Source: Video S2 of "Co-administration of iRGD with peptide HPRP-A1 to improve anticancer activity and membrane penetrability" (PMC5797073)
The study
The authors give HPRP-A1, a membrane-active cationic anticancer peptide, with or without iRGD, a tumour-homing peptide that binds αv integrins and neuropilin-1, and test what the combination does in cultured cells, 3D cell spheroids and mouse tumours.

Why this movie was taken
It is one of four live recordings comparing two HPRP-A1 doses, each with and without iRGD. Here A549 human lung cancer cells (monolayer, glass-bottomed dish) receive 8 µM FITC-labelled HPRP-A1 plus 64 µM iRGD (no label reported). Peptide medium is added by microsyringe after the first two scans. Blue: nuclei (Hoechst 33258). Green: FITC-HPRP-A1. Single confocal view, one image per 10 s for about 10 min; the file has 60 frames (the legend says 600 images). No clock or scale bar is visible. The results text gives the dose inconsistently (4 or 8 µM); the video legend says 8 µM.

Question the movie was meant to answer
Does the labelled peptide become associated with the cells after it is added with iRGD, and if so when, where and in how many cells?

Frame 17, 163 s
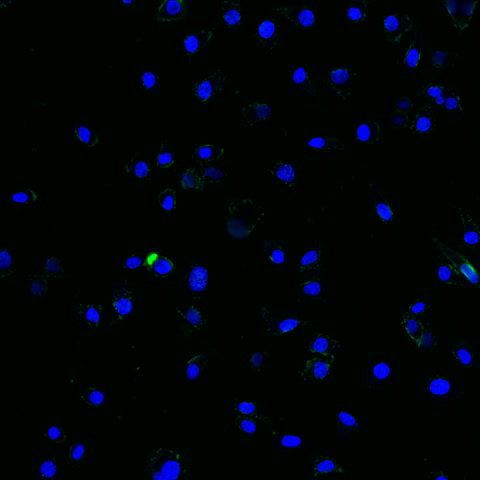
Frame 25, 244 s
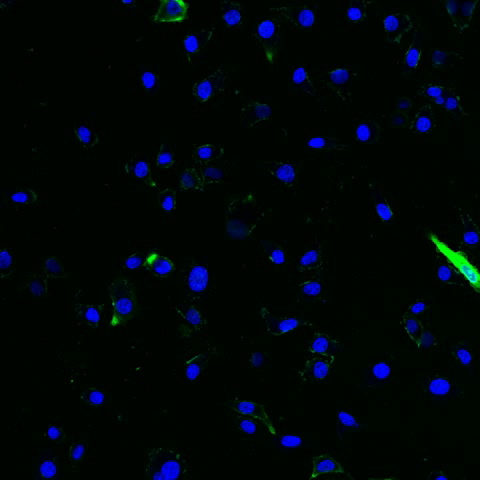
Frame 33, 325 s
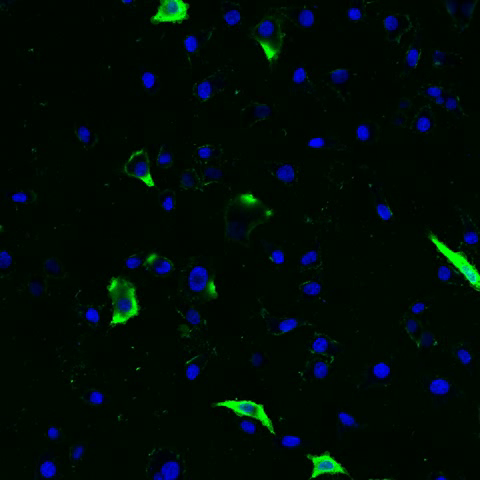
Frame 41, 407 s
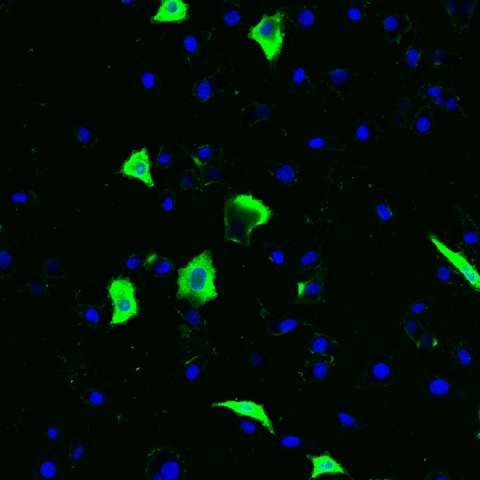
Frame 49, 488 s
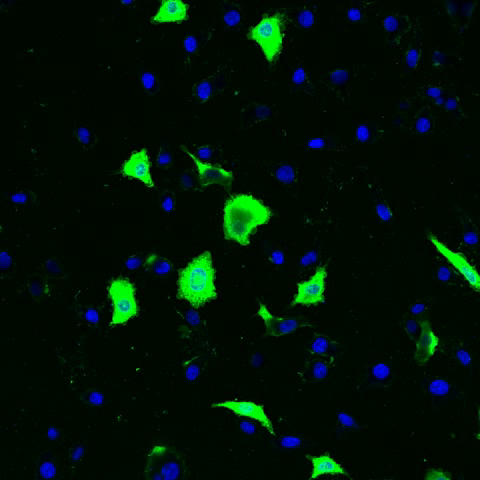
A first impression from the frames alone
Entry stalls in a sharply confined lobe, then breaks through and crosses the cell as a slow front. FITC-HPRP-A1 first appears as a small edge spot at about 275–285 s. It grows into an intense lobe beside the nucleus and stays largely confined there until about 356 s, while the rest of the cell carries only faint signal. Label then passes around the nucleus by 376 s and fills the cytoplasm by about 397–407 s. Free diffusion of a small peptide should cross a cell in seconds, so two steps seem likely: a contained local lesion, then loss of containment with capture-limited spread. The stall could reflect membrane repair, saturation of local binding sites, or a thin lamella separated from the thicker cell body.

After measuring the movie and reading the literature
Peptide patch grows slowly, then fills the cell
In one lung cancer cell a labelled membrane-damaging peptide enters at a spot on the edge and forms a patch that keeps growing slowly without stopping, and the rest of the cell then fills about four times faster and unevenly, so that parts of the far side brighten before some nearer parts.

No dye for membrane integrity, calcium reporter, inert tracer or z-stack accompanies this movie, so no cause can be tested. What can be tested is the course of filling, in detail for one cell.

FITC-HPRP-A1 appears as an edge spot at frame 28, becomes an intense lobe beside the nucleus, and has mostly filled the cytoplasm by frame 41. The first reader's two speeds are real: the bright area's equivalent radius grows by about 1 px per frame to frame 37 and about 4 px per frame afterwards. The stall is not: area and total signal rise in every frame. Growth does slow in relative terms at frames 35-36, which slightly favours a hold-then-release account. Part of the break at frame 37 comes from a video refresh at that frame, as at frames 13, 25 and 49; the later rise does not.

The idea of one front travelling round the nucleus is not supported in this plane. At frame 38 parts of the far side are at about half their final brightness while nearer sectors are at 16-30%. This is not clean: two far sectors are no brighter than the nearer ones, and at a lower threshold almost all label is connected. A second entry site is possible (35%). Haze of free peptide captured first near the nucleus, or supply from out of plane, is at least as likely (50%); haze is visible from frame 33.

Across cells, slow-then-fast filling occurs in 15 of 19 segmented pieces here and 4 of 8 in S1, so it is common but not general. A second patch of at least 40 px was listed in 5 of 19 and 2 of 8. By eye, second patches are clear in two further cells here, one in S1 and one in S4, and absent from the S3 crop. The S1 and S4 examples may be multinucleate or adjoining cells. Edge lobes occur without iRGD.

I favour a growing local membrane defect with peptide captured nearby (70%, inferred); membrane damage and mitochondrial binding are the paper's own account. Its Fig 5 shows this cell as a dot at 300 s and full at 600 s and plots field means, leaving out the course between. The supplement adds nothing on it.

The nearest paper opened reports FITC-histatin-5 entering Candida from one restricted membrane site; RT39 in sporozoites is similar. What is left is the slow growth of a confined patch and the uneven fill in an adherent human cell: a new case of a known kind, of modest interest.

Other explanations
(1) One entry site; free peptide reaches the far side as haze, or above/below the nucleus, and is captured first where binding structure is dense. FOR: haze from frame 33; first far band hugs the nucleus; connected at green >30; mitochondrial binding. AGAINST: lead of +120 to +150 persists after dividing by final level, though this correction does not measure affinity. 50%; level with or ahead of a second entry (35%).

(2) Repair or containment that holds then fails (first reader). FOR: two speeds and the relative slow-down at frames 35-36. AGAINST: uptake never stops or falls; no repair readout. 15%, cannot be excluded.

(3) Thin lamella, overlying cell or bleb. FOR: no z-stack. AGAINST: lobe lies within the final outline and touches the nucleus. 10%.

(4) Compression. FOR: refresh exactly at frame 37. AGAINST: rise sustained to frame 41. Explains part of the abruptness only.

(5) Drift, focus or bleaching. Control nuclei dim as much (0.74 versus 0.69 at frame 37), so Hoechst loss is not specific; does not make a lobe. 3%.
(Rivals 1 and 2 overlap with the local-defect reading, so the figures do not sum to 100.)

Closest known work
NEAREST, PMC2568956 (passages read): FITC-histatin-5 in Candida albicans, a frame every 9 s. Same: spot at one restricted membrane site, then cytoplasmic filling; PI enters at the same spot. Differs: yeast, one site per cell, rapid diffusive spread. Left as new: an adherent human cell with a bright patch confined for about 80-90 s while it grows, then an uneven faster fill.

PMC10974242 (passages read): FITC-RT39 in Plasmodium sporozoites; local, often posterior, permeabilisation, with peptide on membranes. Parasite; no growing confined lobe in the passages read.

PMC4583266 (passages read): same FITC-HPRP-A1 in HeLa, every 30 s to 180 s; entry ascribed to membrane damage; no entry sites described in the passages read.

PMC11371239 (passages read): cell-penetrating peptide uptake tied to membrane damage; no entry-site imaging found. PMC3904941 (keyword search only, no match).

From memory, untested: 'nucleation zones' of arginine-rich peptides in mammalian cells, which would lower the novelty further.

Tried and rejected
Complete stall: rejected, but a relative slow-down remains. Single in-plane front round the nucleus: not supported, though -165/-150 sectors and the green >30 connectivity go the other way. Square-root versus constant-speed advance: the lobe is near linear, but saturation and threshold dependence make a mechanism call unsafe. Hoechst loss as early leak: rejected, controls dim alike. Special to this cell: rejected for slow-then-fast (15 of 19). Universal: also rejected (4 of 19 here and 4 of 8 in S1 do not show it; masks come from frame 59, so cells still loading are truncated). iRGD needed for lobes: rejected by eye (S1, S3). Whether iRGD alters the slow-then-fast share: one field each, not testable. Permissive second-patch count (at least 12 px): 15 of 19 and 5 of 8, discarded because surface dots and cell rims count too. Ten searches found no mammalian movie of this pattern.

